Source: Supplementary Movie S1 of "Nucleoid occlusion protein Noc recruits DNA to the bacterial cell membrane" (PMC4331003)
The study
The authors investigate how Noc, a DNA-binding protein that binds specific sequences scattered around the Bacillus subtilis chromosome, helps to prevent cell division over the nucleoid. They compare normal Noc with altered versions and with drug-treated cells.

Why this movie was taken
It is the untreated, normal-protein case in a set of three TIRF movies. Living B. subtilis cells (strain DWA206) make full-length Noc fused to a monomeric yellow fluorescent protein (Noc-mYFP), induced with 0.5% xylose in CH medium, with no drug added. Signal is shown in white on black. Bottom panel: TIRF, which shows mainly fluorescence close to the cell surface facing the coverslip. Top panel: the corresponding 'zero-angle' image of the same field, which looks the same in the first and last frames and so may be a still. DNA and membrane are not stained. One TIRF image every 500 ms for about 30 s (61 frames); the clock is printed in seconds. Scale bar 5 µm.

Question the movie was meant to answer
Where is Noc-mYFP signal found at the cell surface, and how does it behave over half a minute?

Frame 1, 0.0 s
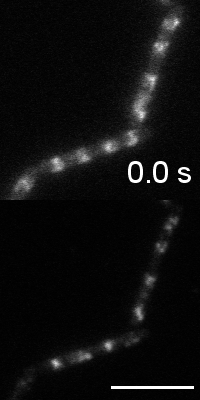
This is a chain of rod-shaped *Bacillus subtilis* cells, whose chromosomes lie folded as nucleoids along the cell length. Division begins when FtsZ assembles a ring under the membrane, and Noc helps keep that machinery from cutting across DNA. From other work, Noc is a relative of ParB that binds dozens of sites spread around the chromosome but sparse near the terminus, so the region replicated last is left permissive as sister chromosomes separate. What the movie probes is whether DNA-bound Noc also reaches the cell periphery, where division proteins assemble, and how stable it is there.

At the start, Noc-mYFP is concentrated in patches roughly 1.5–2 µm apart along the chain, with weaker signal between them. This fits protein gathered on successive nucleoids, although neither DNA nor septa are stained. In TIRF many of these patches persist as smaller, uneven clusters, some resolving into two or three spots, so part of the Noc pool lies close to the coverslip-facing surface. Patches at the bend and at one end of the chain are much dimmer in TIRF than in the zero-angle view; there Noc may lie deeper, or the cell may sit farther from the glass. Proximity alone does not prove membrane binding.

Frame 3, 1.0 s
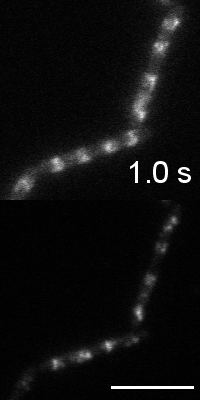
Noc-mYFP holds its place at the cell surface over this first second: each main TIRF cluster stays within its own patch, and none travels along the cell or moves to a neighbouring patch. From other work, a freely diffusing protein of this size would spread over a micrometre or more of bacterial cytoplasm in a second, so Noc here is probably held by something slow, most simply the chromosome, perhaps with the membrane as well. Individual molecules could still exchange while the clusters persist.

Within patches, the finer pattern is less steady. The pair of spots near the upper end of the chain remains a pair but looks more distinct, the neighbouring cluster dims, and the weak patch at the bend now shows a small spot. Such changes could reflect small movements of Noc-bound DNA toward or away from the glass, or binding turnover, but over three frames they are hard to separate from noise and early bleaching.

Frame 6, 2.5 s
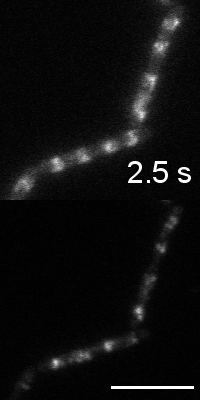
Noc-mYFP remains anchored patch by patch while its arrangement inside each patch shifts over fractions of a second. In the uppermost patch both spots persist about half a micrometre apart; the outer one brightens at 2.0 s and has lost that gain by 2.5 s, while the inner one hardly changes. The next cluster along becomes more compact and a little brighter, so its earlier dimming was not simply bleaching, which cannot reverse in this steady way. Elsewhere, the cluster midway along the upper arm fades at 2.5 s and one in the lower arm becomes grainier. The bright cluster just above the bend stays in place, but a smaller lobe stands apart from its main spot on the side nearer the bend.

Opposite changes in neighbouring patches also argue against a focus shift of the whole chain. Probably Noc-bound stretches of chromosome jiggle locally, bringing some complexes toward the surface and others away. Noc binding to and releasing DNA, or the membrane if it contacts it, would look similar. The displacements are only a few tenths of a micrometre, as expected for tethered rather than free protein, but single-frame flicker contributes too.

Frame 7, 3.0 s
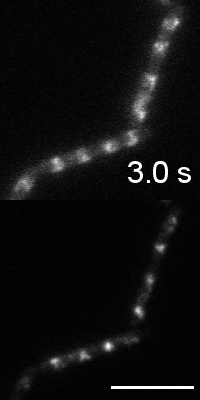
Noc-mYFP is still in the same patches, but its arrangement inside nearly all of them differs at once, in a way the biology of half a second does not explain. The second patch from the top is now one bright, compact spot instead of an oblique, two-lobed cluster, the lower-arm cluster closest to the bend is about 45% brighter at its peak, the one midway along the upper arm is a distinct spot, and the uppermost patch is dimmer at both of its sites. The overall change is about four times that of a usual half-second step and involves nearly the whole chain together, so these two frames are probably not consecutive in real time.

These differences therefore cannot be read as Noc gathering or loosening within half a second. What survives the break is the layout: the chain has not moved and each patch keeps its place, so whatever holds Noc there, most simply the chromosome and perhaps the membrane as well, outlasts the missing interval, whose length is unknown. Rates of rearrangement are better taken from frames on one side of this break.

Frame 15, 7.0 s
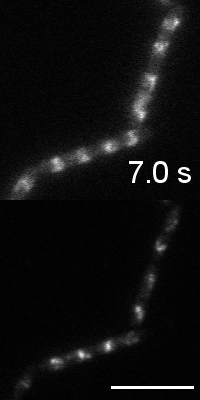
Noc-mYFP stays with its own patches for four more seconds, so whatever holds it outlasts the rearrangements inside them. In the second patch from the top, the compact cluster broadens across the cell by about 4.5 s, then opens by 6.5–7.0 s into a hook with a dimmer arm toward the uppermost patch. A looping or stretching Noc-bound DNA segment could produce this shape, as could Noc binding at neighbouring sites. The uppermost patch fades steadily instead: both of its sites weaken by about a quarter and by 7.0 s only a dim, diffuse signal is left.

The cluster midway along the upper arm also weakens, while the middle cluster of the lower arm tightens into a brighter spot by 6.5–7.0 s. The chain as a whole loses only about 4% of its signal, so bleaching explains little of the fading and none of the gain. More likely, Noc in the uppermost patch has moved deeper or let go of the surface; from other work, its contact with the membrane is transient (PMC8429893). The persistence of the patches fits chromosome binding, with or without membrane contact, and does not show that individual Noc molecules stay bound.

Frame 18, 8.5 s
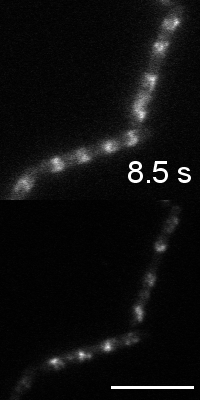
Noc-mYFP stays tethered to the same patches, and the hook in the second patch from the top proves short-lived. Its dimmer arm toward the uppermost patch is lost by 7.5 s, the remaining signal is compact by 8.0 s, and at 8.5 s it is slightly rounder at the same site. The cluster had therefore opened and closed again within a few seconds without moving along the cell. This is what a flexible, Noc-bound DNA segment held by the nucleoid would do, though Noc unbinding from the arm would look the same.

The middle cluster of the lower arm, tight at 7.0 s, loosens for about a second and is compact again at 8.5 s with a dimmer extension toward the bend. The cluster just above the bend goes the other way, dimming by about 15% and spreading along the cell into two lobes. The uppermost patch reaches its weakest point near 8.0 s, with no clear spot left, and the patch at the far end of the lower arm fades. The chain's total signal stays level, so movement away from the surface or Noc release explains these losses better than bleaching.

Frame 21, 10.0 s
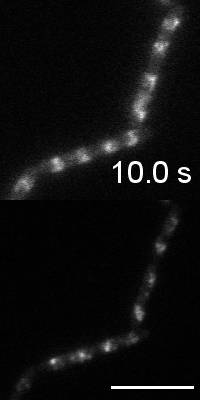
Noc-mYFP keeps its patch-by-patch anchorage through this second and a half, and the rearrangements are smaller than the earlier hook. In the second patch from the top, the compact cluster becomes wedge-shaped by 9.5 s and is a slightly dimmer, notched wedge at 10.0 s, still at the same site. Closing of the hook therefore did not lock the complex into a fixed shape; probably a few Noc-bound DNA segments, too close together to resolve, keep shifting relative to one another.

The uppermost patch stays weak, but its outer site begins to regain signal: a small peak stands out there from 9.5 s, with a fainter one at the inner site. In the lower arm, the bright cluster nearest the far end narrows to a small spot with a dimmer tail toward the bend. The cluster just above the bend keeps the elongated, two-lobed form it had at 8.5 s, so it too seems to hold more than one Noc complex. These images cannot separate local DNA freedom from membrane contact as the control on how far each complex moves.

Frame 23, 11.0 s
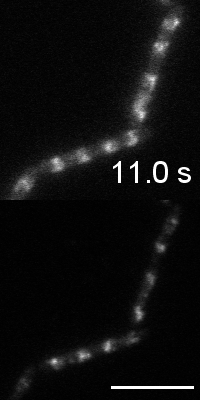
Noc-mYFP remains confined to the same patches, and the main change is a modest recovery in the uppermost one. Its outer spot, faint at 10.0 s, is clearer at 10.5 s and again at 11.0 s, while the inner area stays dim. Noc therefore comes back into focus at a site where it had been dim for several seconds, so the earlier fading was at least partly reversible and not only bleaching. A Noc-bound DNA segment returning toward the surface would do this, as would Noc rebinding there.

In the second patch, the notched wedge closes into a compact spot by 11.0 s without shifting along the cell. The cluster nearest the far end of the lower arm is at its narrowest at 10.5 s and broadens slightly toward the bend at 11.0 s. The cluster just above the bend keeps its two lobes. Recovery at one site while the others hold their form points to local movement or exchange of Noc rather than a change in the whole cell.

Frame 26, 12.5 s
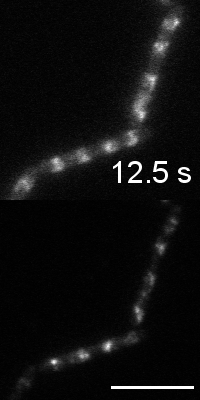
Noc-mYFP is still held in the same patches. The cluster just above the bend, already two-lobed for several seconds, lengthens slightly further along the cell from 11.5 s and by 12.5 s is dimmer. It probably holds at least two Noc complexes that shift relative to one another within a tethered region, as in neighbouring patches.

In the lower arm, the cluster nearest the far end contracts again into a small, bright spot, and the one closest to the bend also becomes more compact and brighter, while signal at the bend spreads and fades. Such gains alongside losses fit local DNA movement or Noc rebinding better than uniform bleaching. The second patch from the top loosens, then returns to a notched wedge much like that at 10.0 s, suggesting that a few complexes revisit similar arrangements. The outer spot of the uppermost patch lasts throughout, so its return was more than flicker.

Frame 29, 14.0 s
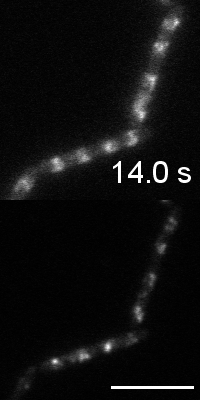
Noc-mYFP stays in its patches, and the inner complex of the uppermost one now comes back. Its signal, dim for about ten seconds, sharpens beside the outer spot by 13.0 s, and the two are clearly separate and nearly equal at 13.5 s, about half a micrometre apart. By 14.0 s the gap has partly filled, but both peaks can still be made out. A similar pair was there at the start of the movie, so this nucleoid probably carries at least two Noc-bound regions that can lie near the surface at the same time. Turnover of Noc at two fixed groups of binding sites, or its membrane contact breaking and re-forming there, would look much the same.

Just above the bend, the two-lobed form persists through 14.0 s. The second patch from the top only varies around its wedge shape, and the compact cluster closest to the bend in the lower arm stays bright. Some local arrangements thus last for seconds while others loosen within half a second, all without Noc leaving its tethered region.

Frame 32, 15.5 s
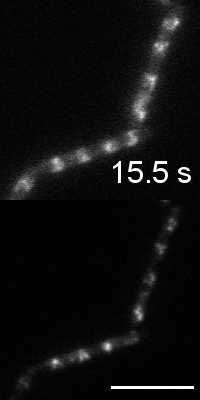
Noc-mYFP keeps its patch-by-patch anchorage past the movie's halfway point, and in the uppermost nucleoid the balance shifts between its two sites. The outer site is the brighter at 14.5 s, then the inner one gains until at 15.5 s a small inner spot is slightly the brighter of the two. The inner site, dim for about ten seconds before, has thus recovered at nearly its original place, which strengthens the idea of two Noc-bound regions tethered a few tenths of a micrometre apart. Their relative brightness probably changes as each moves toward or away from the surface, though Noc turnover would look similar.

In the second patch, the wedge widens across the cell and becomes notched and somewhat dimmer, without shifting lengthwise. The cluster just above the bend keeps its elongated, roughly two-lobed form, so that arrangement has lasted about eight seconds. The other clusters change little beyond flicker.

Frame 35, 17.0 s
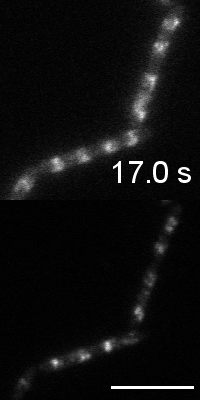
Noc-mYFP stays in its patches, and the uppermost nucleoid keeps signal at both of its neighbouring sites for the whole interval. The inner spot is the sharper one at 16.0 s. By 16.5 s it has broadened while the outer site has gathered into a brighter spot, and at 17.0 s the two lie side by side at similar brightness. Because both are present together, a single complex moving back and forth is unlikely; two Noc-bound regions, each varying in shape or depth, fit better. Noc turnover at either site remains possible.

In the second patch, the notched wedge partly fills in and becomes more compact by 17.0 s, again without moving along the cell. The cluster just above the bend keeps its elongated, two-lobed form. Signal elsewhere varies only about as much as the flicker between frames, so the tethering is unchanged.

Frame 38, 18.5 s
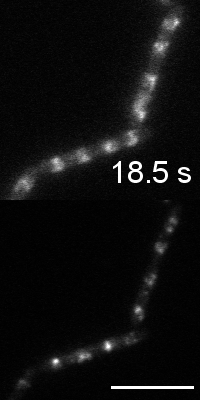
Noc-mYFP stays anchored in its patches, and the two complexes on the uppermost nucleoid separate more cleanly. They still touch at 17.5 s, but by 18.0 s a dim gap lies between them, and at 18.5 s they are two distinct spots about 0.6 µm apart. Both sites have now kept signal for about five seconds, which further supports two Noc-bound regions rather than one complex moving between sites. Probably each region drew in on itself or the DNA between them shifted slightly, although loss of Noc bound between them would also open a gap.

Several other clusters become more compact at the same time. In the lower arm, the ones nearest the far end and closest to the bend sharpen and brighten by about a quarter by 18.0 s, and the cluster just above the bend gathers into its lobe farther from the bend. Bleaching cannot explain these gains; local clustering of Noc-bound DNA or closer approach to the surface could. A slight focus change might add to the shared part, but the second patch widens into a broader, rounder cluster at the same site, so the nucleoids do not all change alike.

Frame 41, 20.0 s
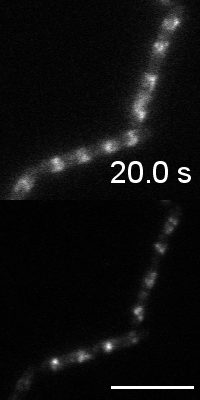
Noc-mYFP remains held in its patches, and the clean separation of the two complexes on the uppermost nucleoid does not last. Signal partly fills the gap between them by 19.0 s, they stay joined as two lobes at 19.5 s, and at 20.0 s both peaks remain in a dimmer, grainier cluster over the same stretch of cell. The gap thus opened and partly closed within about a second, as expected if the two Noc-bound regions sit on flexible DNA with further bound sites between them. Noc rebinding in the gap would look the same.

Midway along the upper arm, signal near the surface rises by about a tenth, so Noc there comes closer to the glass or accumulates. The second patch, rounder at 18.5 s, becomes notched by 19.5 s and returns to a wedge at 20.0 s, a shape it has now taken several times, probably because its complexes are tethered in a similar layout throughout. In the lower arm, the two compact clusters, nearest the far end and closest to the bend, barely change, so tighter arrangements can persist while neighbouring nucleoids rearrange.

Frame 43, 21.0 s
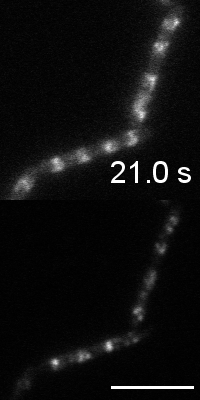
Noc-mYFP stays in its patches, and the two complexes on the uppermost nucleoid draw apart again. The grainy cluster at 20.0 s becomes two joined lobes by 20.5 s and two spots with a dim waist between them at 21.0 s, at nearly the same sites as the pair seen at 18.5 s. The blurring at 20.0 s therefore did not erase that arrangement. Probably the same two Noc-bound regions are held by the nucleoid while the DNA linking them shifts in shape or depth, although Noc unbinding and rebinding at fixed sites would look similar.

In the second patch, the wedge dims slightly and opens into a notched, two-armed form at the same place. The cluster midway along the upper arm is at its brightest at 20.5 s, then fades within half a second into a longer streak at 21.0 s, too abruptly for bleaching; a Noc-bound segment spreading or moving away from the surface could do this, though a single frame proves little. The two compact lower-arm clusters loosen only slightly.

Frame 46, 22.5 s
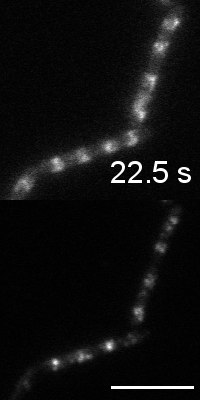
Noc-mYFP stays in its patches, and in the uppermost one the balance now tips toward the outer of the two complexes. The inner spot blurs by 21.5 s while the outer one brightens; they remain joined but unequal, and at 22.5 s a compact outer spot sits beside a smaller, dimmer inner one. Both sites stay occupied, so probably the inner Noc-bound region has moved slightly deeper or spread along the DNA, although loss of some Noc there would look the same.

In the second patch, the open, two-armed form closes by 21.5 s, widens again at 22.0 s, then becomes a rounder cluster, all without moving along the cell. The cluster midway along the upper arm, a faint streak at 21.0 s, is a distinct spot again already at 21.5 s and varies around that form to 22.5 s, so the streak lasted only one frame and Noc had not been lost from that site. In the lower arm, the two compact clusters persist while signal at the bend weakens.

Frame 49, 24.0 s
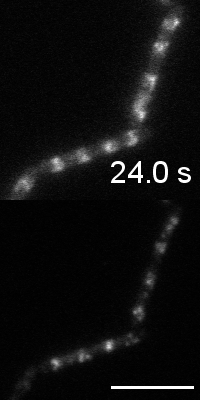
Noc-mYFP keeps its tethered layout. In the uppermost patch, the outer complex stays the stronger of the two while the inner one remains joined to it, so the imbalance seen at 22.5 s was not flicker. A fainter third spot lies between this pair and the second patch, clearest at 23.0 and 24.0 s and blurred at 23.5 s. It may be another small Noc-bound region on the same nucleoid, near the limit of detection.

The cluster just above the bend changes most: it gathers into a single bright, compact spot at 23.0 s, then loosens and loses about a third of its peak brightness by 23.5–24.0 s. The second patch, rounder at 22.5 s, has returned to its familiar wedge by 24.0 s without moving along the cell, again as if its complexes were tethered in a similar layout. The cluster nearest the far end of the lower arm becomes less compact. Signal from the chain as a whole has barely fallen since about 10 s, so local DNA movement, Noc turnover or loss of surface contact explains these changes better than bleaching.

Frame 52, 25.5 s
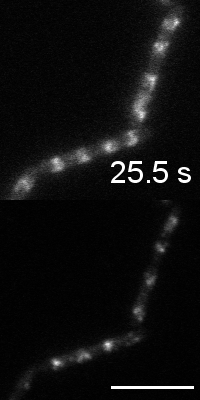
Noc-mYFP stays in its patches, and the paired complexes on the uppermost nucleoid part and merge once more. They are distinct spots with a dim waist at 24.5 s, still resolved at 25.0 s, and by 25.5 s one elongated cluster over the same stretch of cell, brighter at its outer end. Each time the pair blurs, signal stays within that stretch, so the Noc-bound regions probably shift on DNA whose overall position the nucleoid fixes; Noc turnover at fixed sites remains an alternative. The possible third spot beside them dissolves into diffuse signal, so it may not have been a separate complex.

In the second patch, the wedge opens into a notched form at 24.5 s, then gathers into a smaller spot with a faint arm by 25.5 s. The lower-arm cluster nearest the far end tightens again, reversing its earlier loosening, while the separate spots at the bend blur into a streak. Even late in the movie, neighbouring nucleoids rearrange their Noc independently.

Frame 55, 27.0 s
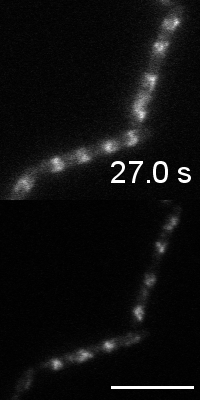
Noc-mYFP stays tethered in its patches, and the second one again opens and regathers in place. Its small spot with a faint arm becomes a notched V by 26.0 s, an oblique cluster by 26.5 s and the familiar notched wedge at 27.0 s. Returning to this layout so late suggests that its few Noc-bound DNA segments remain held in similar relative positions.

In the uppermost patch, the elongated cluster resolves into a stronger outer and weaker inner lobe, which are more nearly equal by 27.0 s. Faint signal links this pair to the second patch at 26.0 s without forming a lasting spot, weakening the case for a third discrete complex.

In the lower arm, the cluster nearest the far end loosens and dims, while the middle one becomes brighter and slightly more compact. The cluster just above the bend also brightens at 27.0 s. The chain's total signal is level, so local DNA movement or Noc turnover, rather than bleaching, best explains these opposing changes.

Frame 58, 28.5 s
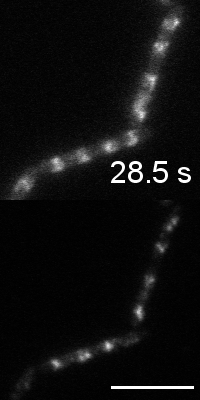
Noc-mYFP is still held in its patches near the end of the movie, and the two complexes on the uppermost nucleoid become easier to tell apart again. Their lobes run together at 27.5 s, the inner one sharpens at 28.0 s, and at 28.5 s two spots of equal brightness sit either side of a shallow gap, at nearly the sites the pair has occupied since 13 s. The two peaks have been resolvable in almost every frame over those 15 seconds, so this is better read as a lasting pair of Noc-bound regions whose sharpness varies than as separate partings and meetings; Noc exchanging at fixed sites would look much the same.

In the second patch, the wedge becomes an oblique, two-lobed cluster, then a notched V, without moving along the cell. The cluster just above the bend, looser since about 23.5 s, draws into a compact, brighter core by 28.0 s and keeps it, so its earlier dimming was reversible. The lower-arm cluster nearest the far end tightens at 27.5 s but is looser again by 28.0 s.

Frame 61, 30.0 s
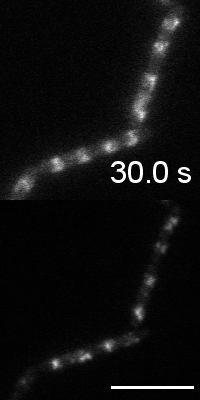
Noc-mYFP ends the half minute in the patches where it began, and the second one gives a clear sign of holding more than one complex. Its notched V draws together into a wedge by 29.5 s, then at 30.0 s opens into two dimmer spots side by side across the cell. Two such lobes were also there at 28.0 s and in the movie's first second, so noise in one frame is an unlikely cause; a few Noc-bound DNA segments usually too close to resolve would explain them, as would Noc lost from between them. On the uppermost nucleoid, the pair stays distinct at 29.0 s, then rejoins as two lobes. The cluster just above the bend stays compact, and the one nearest the far end of the lower arm, loose at 29.0 s, is compact again at 30.0 s.

The whole pattern at 30.0 s matches that at 0.0 s as closely as successive frames match each other, whereas it is unlike that at 3.0 s. The six frames labelled 0.0–2.5 s were therefore probably recorded after this one, which would explain the abrupt change at 3.0 s. In either order, Noc near the surface forms clusters that rearrange locally but never travel between patches. Chromosome tethering can explain this confinement; whether Noc also contacts the membrane needs the altered-Noc and drug-treated cells for comparison.

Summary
In *B. subtilis*, Noc binds DNA sites around the chromosome but, from other work, few near the terminus (PMC4726725), and helps keep division off the nucleoid. Here Noc-mYFP lies in patches about 1.5–2 µm apart, probably one or more per nucleoid, and in TIRF many contain smaller clusters near the coverslip-facing surface. All main clusters stay within their patches throughout. Inside them Noc rearranges over about 0.5 s to several seconds, while the chain's total TIRF signal changes by less than about 10%. The second patch opens into a hook at 6.5–7.0 s, closes by 8.0 s, and later alternates between wedge and notched forms. The uppermost patch fades to a minimum near 8 s; its outer site recovers from 9.5 s and its inner site by 13.5 s, and from then on two spots about 0.5 µm apart can be told apart in almost every frame. The cluster above the bend is two-lobed from about 7 to 17 s, compacts and loosens, and is compact again by 28 s. Probably Noc-bound DNA flexes locally while the nucleoid fixes its overall position; Noc turnover or transient membrane contact could look similar.

One caution concerns order. Nearly every patch changes abruptly between 2.5 and 3.0 s, whereas the frame at 30.0 s runs smoothly into that at 0.0 s. The first six frames were probably recorded last, so 2.5 to 3.0 s is not a half-second event.

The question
Noc-mYFP near the surface forms discrete, uneven clusters within the patches seen at zero angle, with weak signal between them. Over half a minute they change shape and brightness by a few tenths of a micrometre but never travel between patches; compare 3.0, 8.5, 15.5, 22.5 and 30.0 s. This movie alone does not show membrane binding, because TIRF also detects other protein close to the glass, and DNA and membrane are unstained. The companion movies help. Noc lacking its first ten residues still forms bright patches at zero angle but almost vanishes in TIRF: about 3% of its zero-angle brightness, against about 43% here. Surface signal thus depends on that segment, which binds membrane in purified systems and is needed for peripheral foci (PMC8429893). The clusters here are therefore probably membrane-associated as well as DNA-bound, though each comparison shows only one chain. After CCCP, Noc forms many bright surface spots (about 74%), so this treatment did not remove it from the surface.

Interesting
First, the uppermost pair keeps nearly the same two places from about 13 s on, after a long fade. This could mean two Noc-bound chromosomal regions with a preferred layout near the surface. I am fairly confident of the pair, less of the cause. Labelling individual Noc-binding loci alongside Noc would test it.

Second, clusters dim and recover while others do the opposite (6.5–8.5 s; 18.0–18.5 s; 21.0–22.5 s), and total signal stays nearly level. Local DNA movement, Noc exchange or transient membrane contact could do this; other work favours a weak, fast on/off membrane interaction (PMC8429893). Bleaching alone cannot. In the CCCP movie, frame-to-frame change relative to brightness is about half as large, which might mean slower DNA or steadier attachment; with one chain each, confidence is low. FRAP, single-molecule tracking and fixed-cell controls would separate them.

Third, patches at the bend and the far end are bright at zero angle but weak in TIRF. Noc there might be less associated with the surface, but cell height is an equally good explanation, so confidence is low. A membrane dye imaged in TIRF, or three-dimensional super-resolution, would decide.

